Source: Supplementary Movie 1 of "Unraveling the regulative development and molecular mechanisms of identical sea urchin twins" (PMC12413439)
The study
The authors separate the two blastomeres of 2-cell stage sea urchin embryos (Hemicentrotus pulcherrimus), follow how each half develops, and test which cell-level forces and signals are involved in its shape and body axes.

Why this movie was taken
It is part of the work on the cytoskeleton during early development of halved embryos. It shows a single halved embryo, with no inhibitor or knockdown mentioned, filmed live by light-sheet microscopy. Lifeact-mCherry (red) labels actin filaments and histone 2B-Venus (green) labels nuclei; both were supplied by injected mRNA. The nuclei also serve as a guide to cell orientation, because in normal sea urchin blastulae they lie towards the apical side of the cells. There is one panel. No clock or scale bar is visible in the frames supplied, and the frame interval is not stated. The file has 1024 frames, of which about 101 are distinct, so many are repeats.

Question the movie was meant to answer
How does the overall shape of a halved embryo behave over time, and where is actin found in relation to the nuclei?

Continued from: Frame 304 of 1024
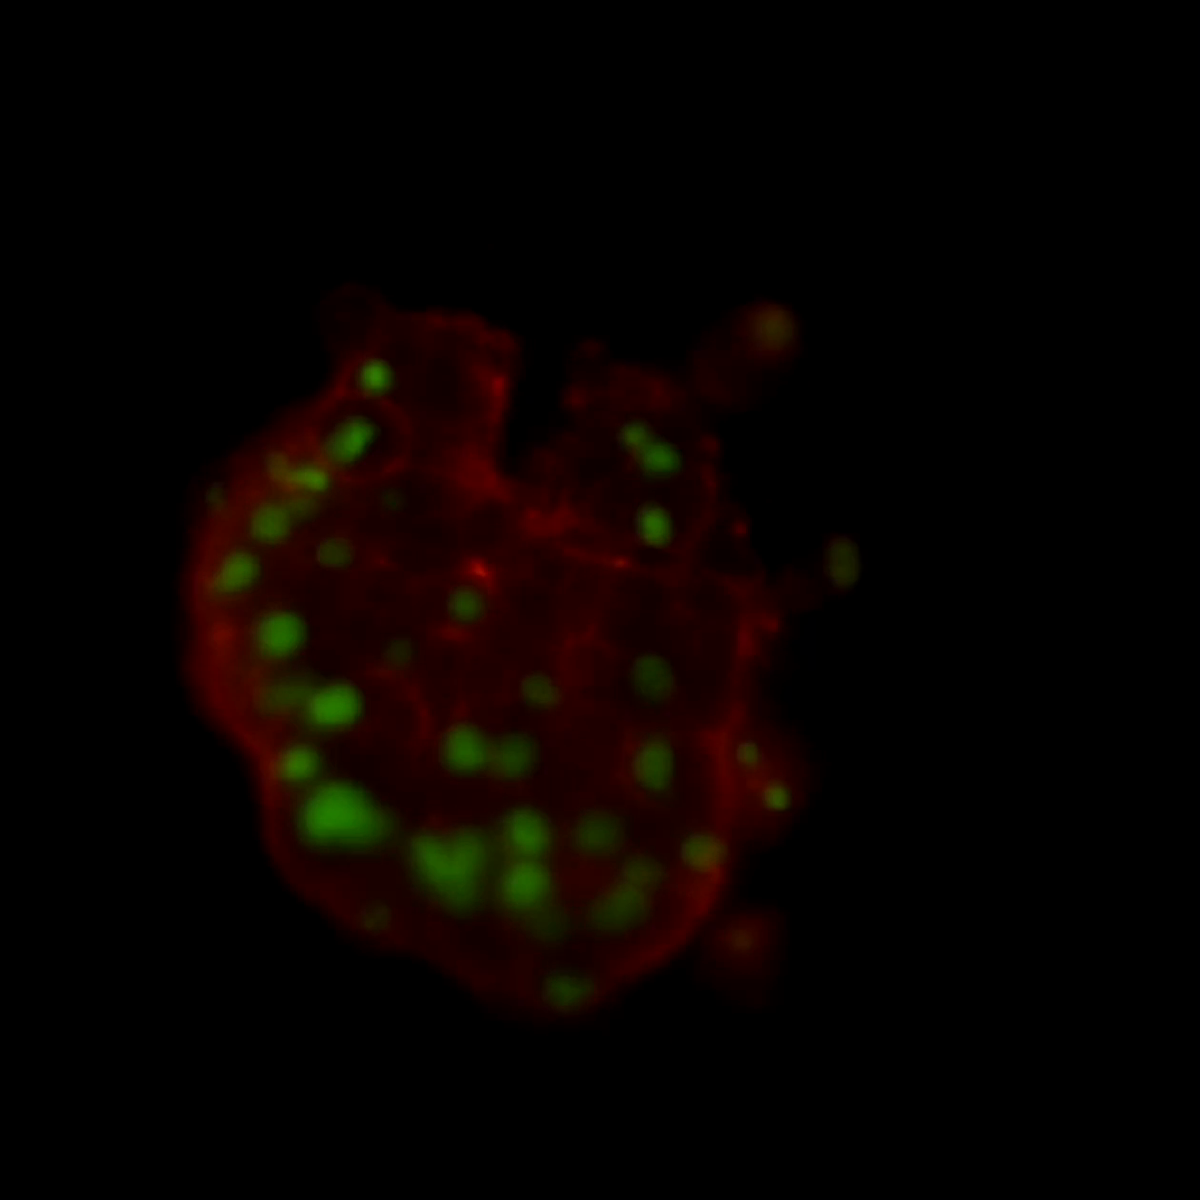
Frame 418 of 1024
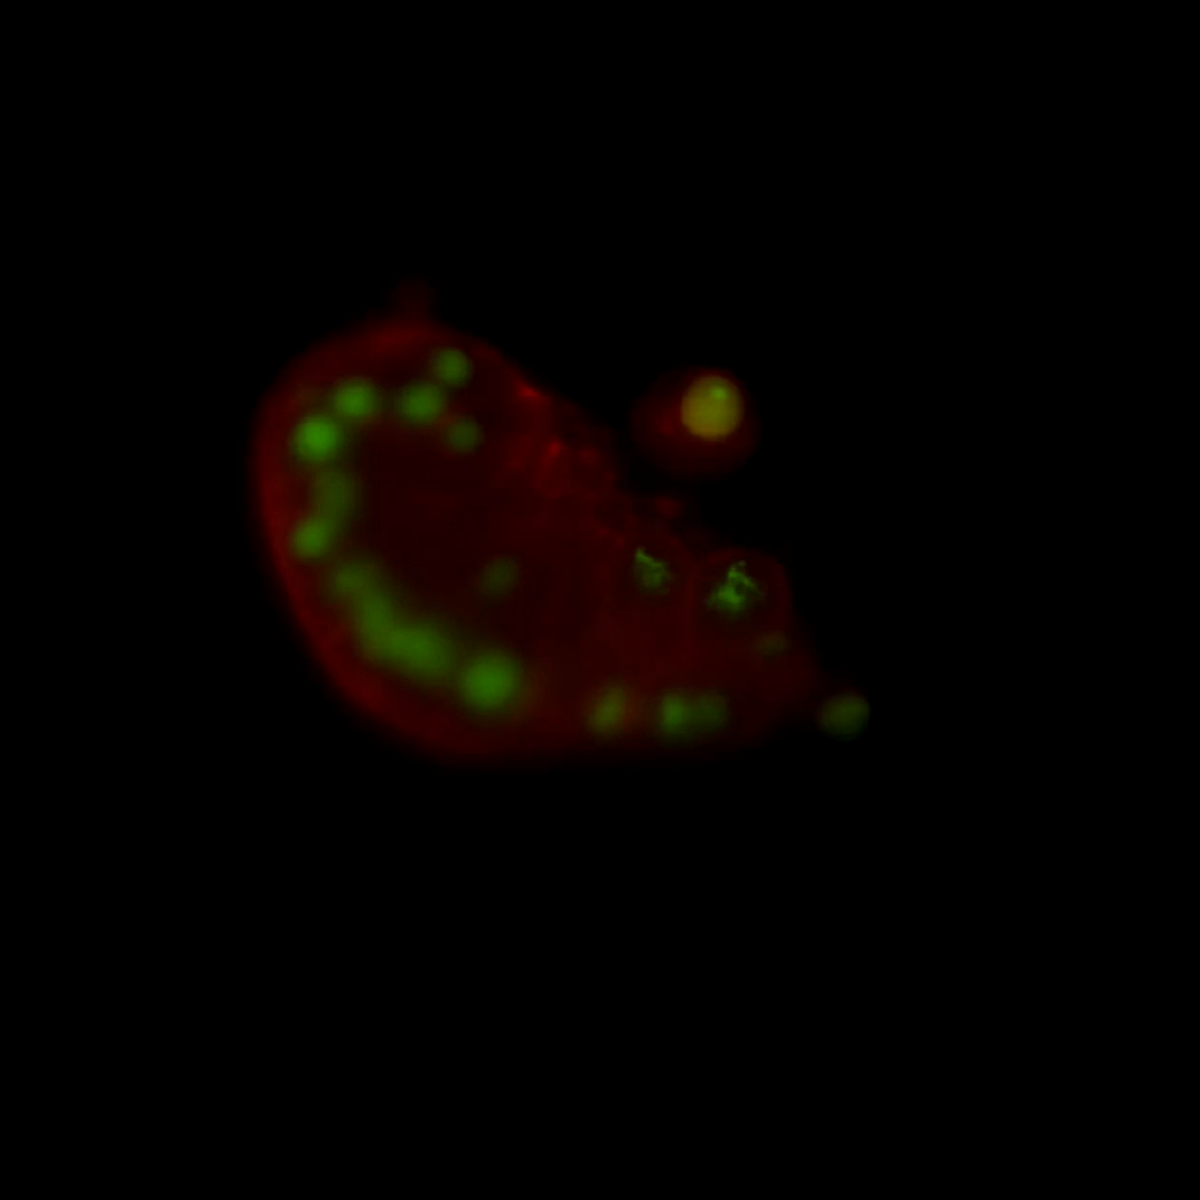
The half embryo has become a compact, bowl-like body: its slot and separate arms give way early on to one oblique face. Either the arms joined along that face or rotation brought another section into view, so this does not prove closure. Its profile falls to about half its former area, which need not mean lost volume. The dent in the smooth flank also disappears, leaving an even curve.

Nuclei now form a clear row along this curve, with a broad Lifeact band outside them, consistent with apical cortex. Beaded actin lines the opposite face, separated from the row by a nucleus-poor zone. That fits basal actin there, but the two faces are about equally bright, so my emphasis on basal enrichment was too simple. Shared cortical tension could be rounding the sheet.

Near the ragged end, two rounded cells hold sharp, thread-like chromatin, probably condensed mitotic chromosomes. One is already condensed near frame 331 and, if the same cell, stays so to 418; its neighbour has a smooth nucleus near 343 that turns clumped by about 355, so it probably enters mitosis here. Neither separates, so mitosis is delayed or the cells are damaged. A detached round cell stays outside.

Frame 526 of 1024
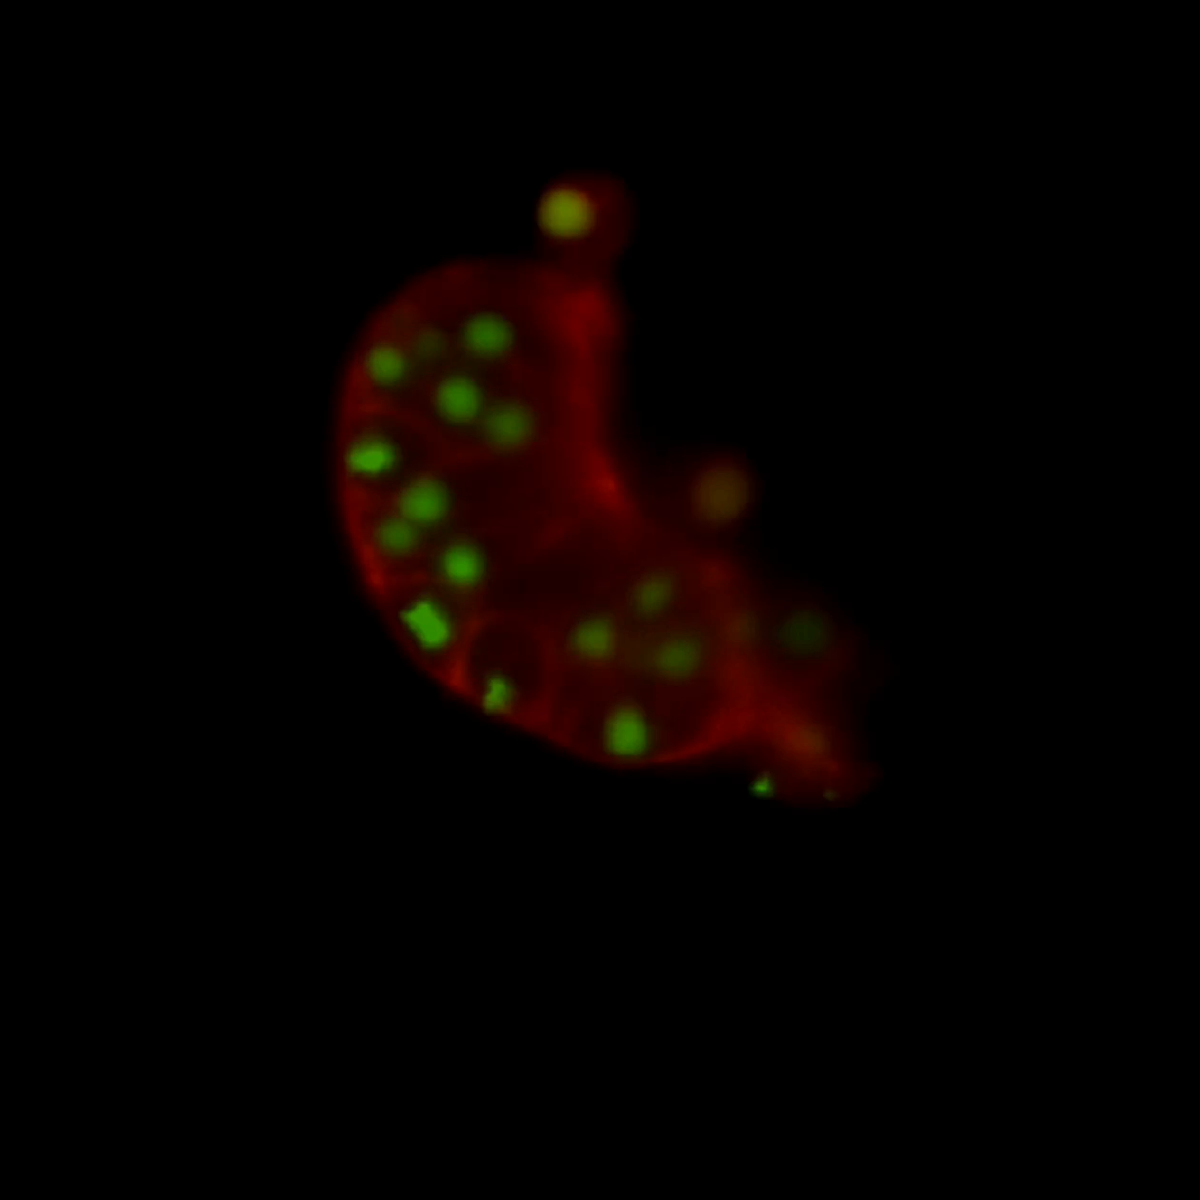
The half embryo bends into a crescent instead of closing: its oblique face first straightens, then hollows into a smooth concavity. As it does so, the beaded Lifeact there joins into a continuous band, finally about 1.3 times as bright as the convex cortex. The nuclei stay in a row along the opposite, convex flank, across a wide nucleus-poor zone, so this is the clearest sign yet of basal actin enrichment. Contraction of that band could shorten the basal side and curl the sheet, though apical actin persists. The even outline at frame 418 was therefore not a lasting closure.

The row then abruptly gives way to scattered nuclei and sharper cell outlines, probably partly because another depth came into view. Dense, angular chromatin now sits against the convex surface, one piece in a rounded, actin-outlined cell. These cells are probably in mitosis, which in other epithelia occurs apically, but no separation is seen. The earlier thread-like figures gave way to two softly outlined nuclei with no clear extra pair, so those cells may have left mitosis undivided, or focus may have blurred them. The ragged end still trails a loose, actin-rich tip.

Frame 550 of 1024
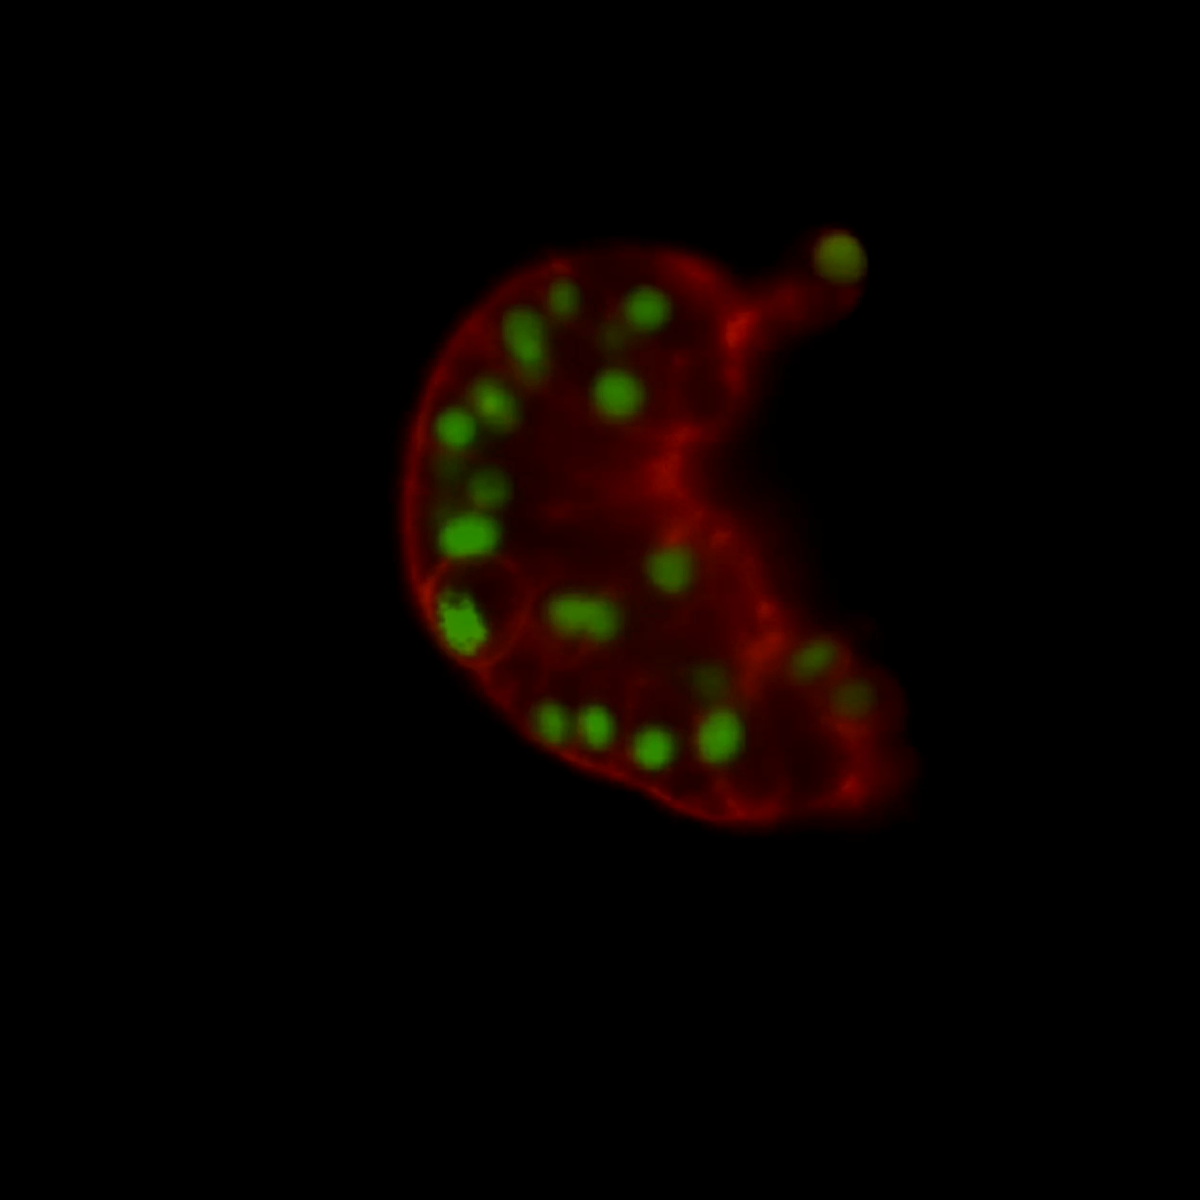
The half embryo is curling further: its inner face goes from a smooth hollow to a deeper, angular notch between two thicker arms, still unjoined. The row of nuclei re-forms along the convex flank and now continues toward the ragged end, beneath a thin Lifeact line, so the scatter at frame 526 was largely a matter of depth. On the concave face the actin band gathers into bright foci, strongest at the notch and about 1.4 times the convex cortex, where faint strands run into the nucleus-poor zone. These may be basal ends of wedge-shaped cells gathered by local contraction. The embryo also turned by roughly 30° in the plane, which alone would not deepen a notch, although some tilt out of the plane cannot be excluded.

A rounded, actin-outlined cell persists on the convex surface; its chromatin goes from narrow pieces to a broad, granular mass. This suggests condensed mitotic chromosomes, without visible separation. The loose tip now appears as a blunt lobe of actin-lined cells, while an actin-rich stalk still tethers a nucleated cell to the upper arm.

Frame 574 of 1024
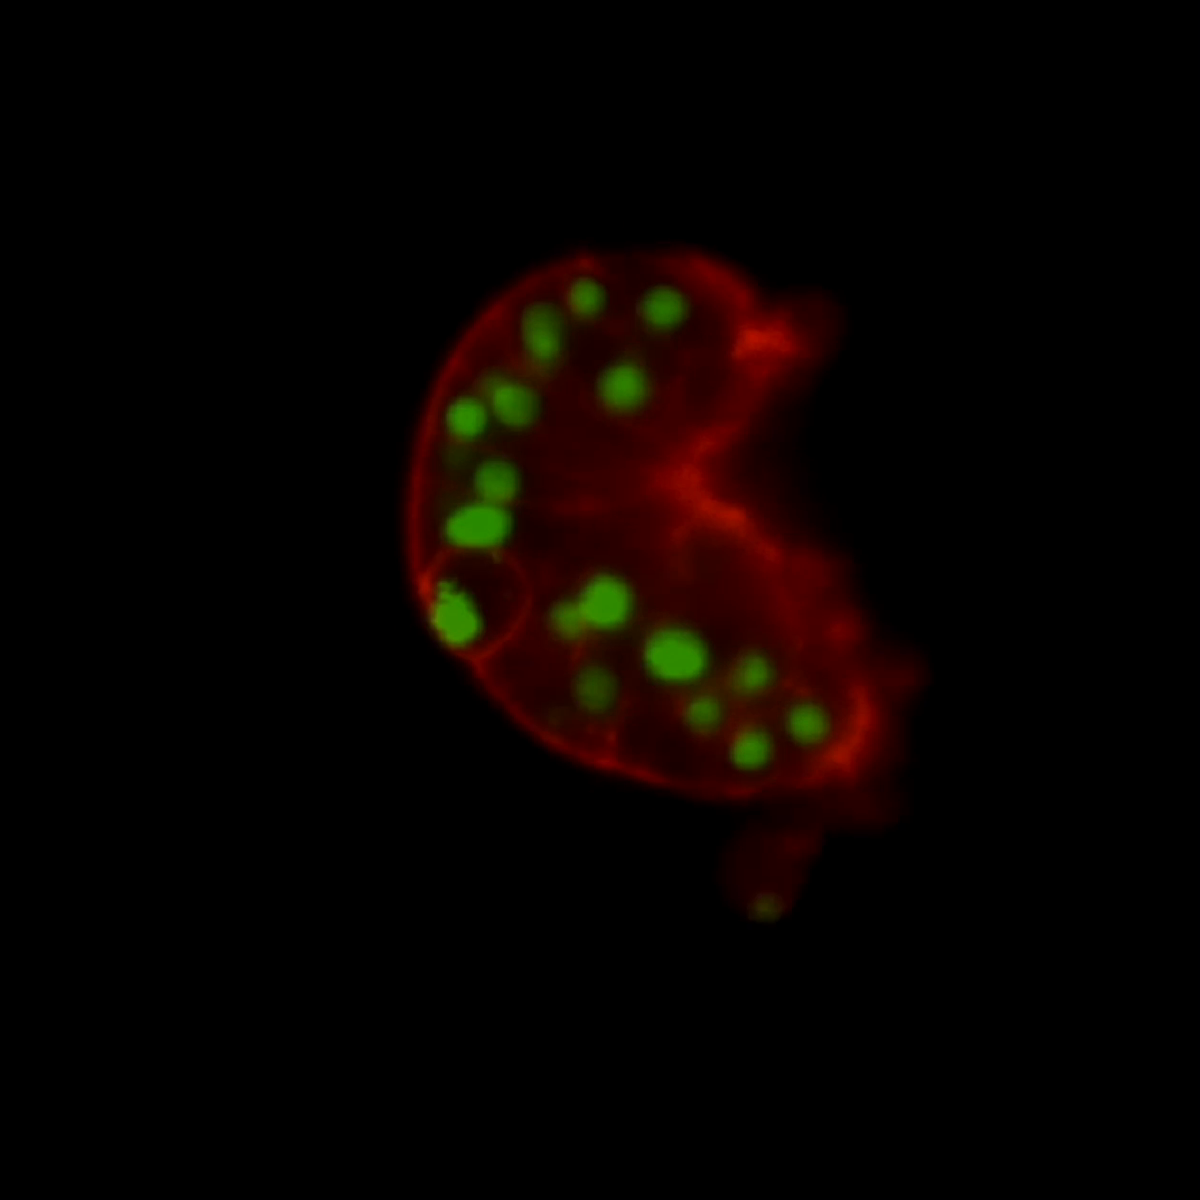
The half embryo holds its curl without bringing its arms together, while F-actin at the notch consolidates. The foci there merge into a more continuous, V-shaped Lifeact band, now about one and a half times as bright as the convex cortex. It still faces a nucleus-poor zone and lies opposite the upper arm's convex row of nuclei. This again fits basal actin, probably contractile, that gathers the inner cell ends. The mouth does not clearly narrow, so any such tension maintains the bend more than it closes the embryo.

The lower arm looks different: its convex row of nuclei is replaced by nuclei deeper in the arm, and its lobed tip by a smoother end capped with actin. The upper arm's nuclei barely move, so the lower arm probably twisted or tilted through the plane; its polarity is less clear here. Only one new time point separates these views, so whether the change was sudden cannot be told.

The rounded convex-side cell keeps granular chromatin against its outer surface, without separation, so delayed mitosis or damage remains possible. The upper arm's tethered nucleus is gone from view, leaving an actin-rich stump, whether by detachment or rotation.

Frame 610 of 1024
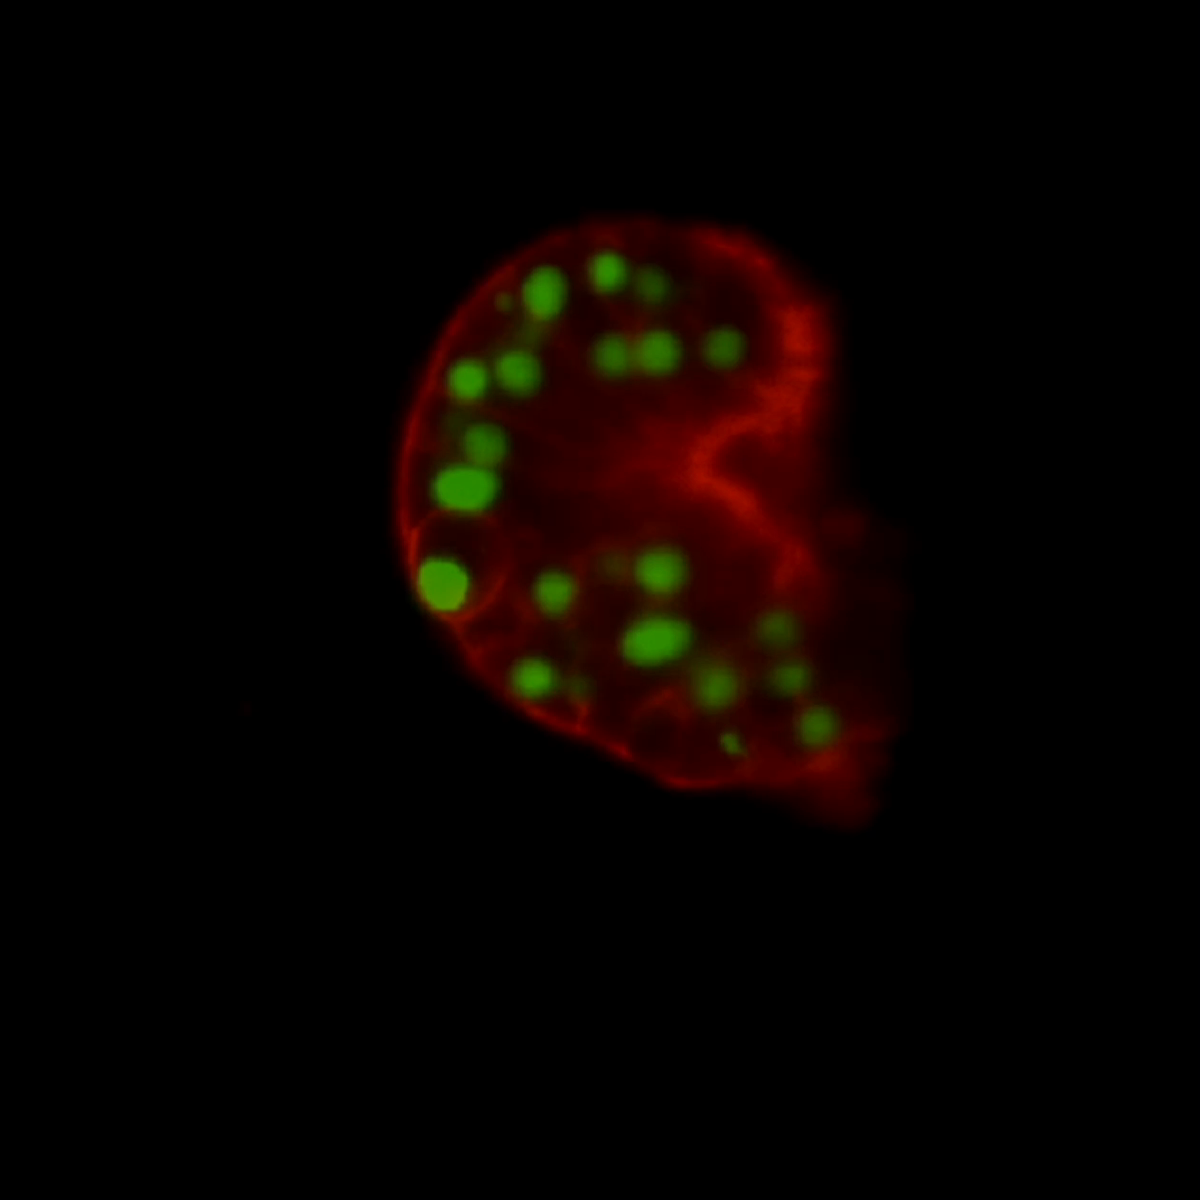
The half embryo curls a little tighter as its upper arm fills out into a rounded lobe that overhangs the notch, though the mouth stays open. Lifeact now forms a thicker, nearly continuous band from that arm's end through the notch to the lower arm, about 1.6 times as bright as the convex cortex. Convex-side nuclei hold their places opposite it, while faint strands fan from the notch toward them. These are probably lateral borders of wedge-shaped cells whose basal ends are being gathered by contraction. This modest narrowing suggests basal tension does more than hold the bend, although three nuclei now lie deeper in the arm, so some tilt probably contributes.

In the rounded convex-side cell, granular chromatin smooths into one compact mass while the actin ring stays as distinct as before. A cell leaving mitosis should relax and divide, and no sister is visible, so failed division or pyknosis becomes more likely. The upper arm's paired nuclei could be sisters or overlapping neighbours. The lower arm's nuclei reshuffle repeatedly, and a tiny histone-labelled piece there could be a nuclear fragment or the grazed edge of condensed chromosomes. The loose cell below is no longer visible.

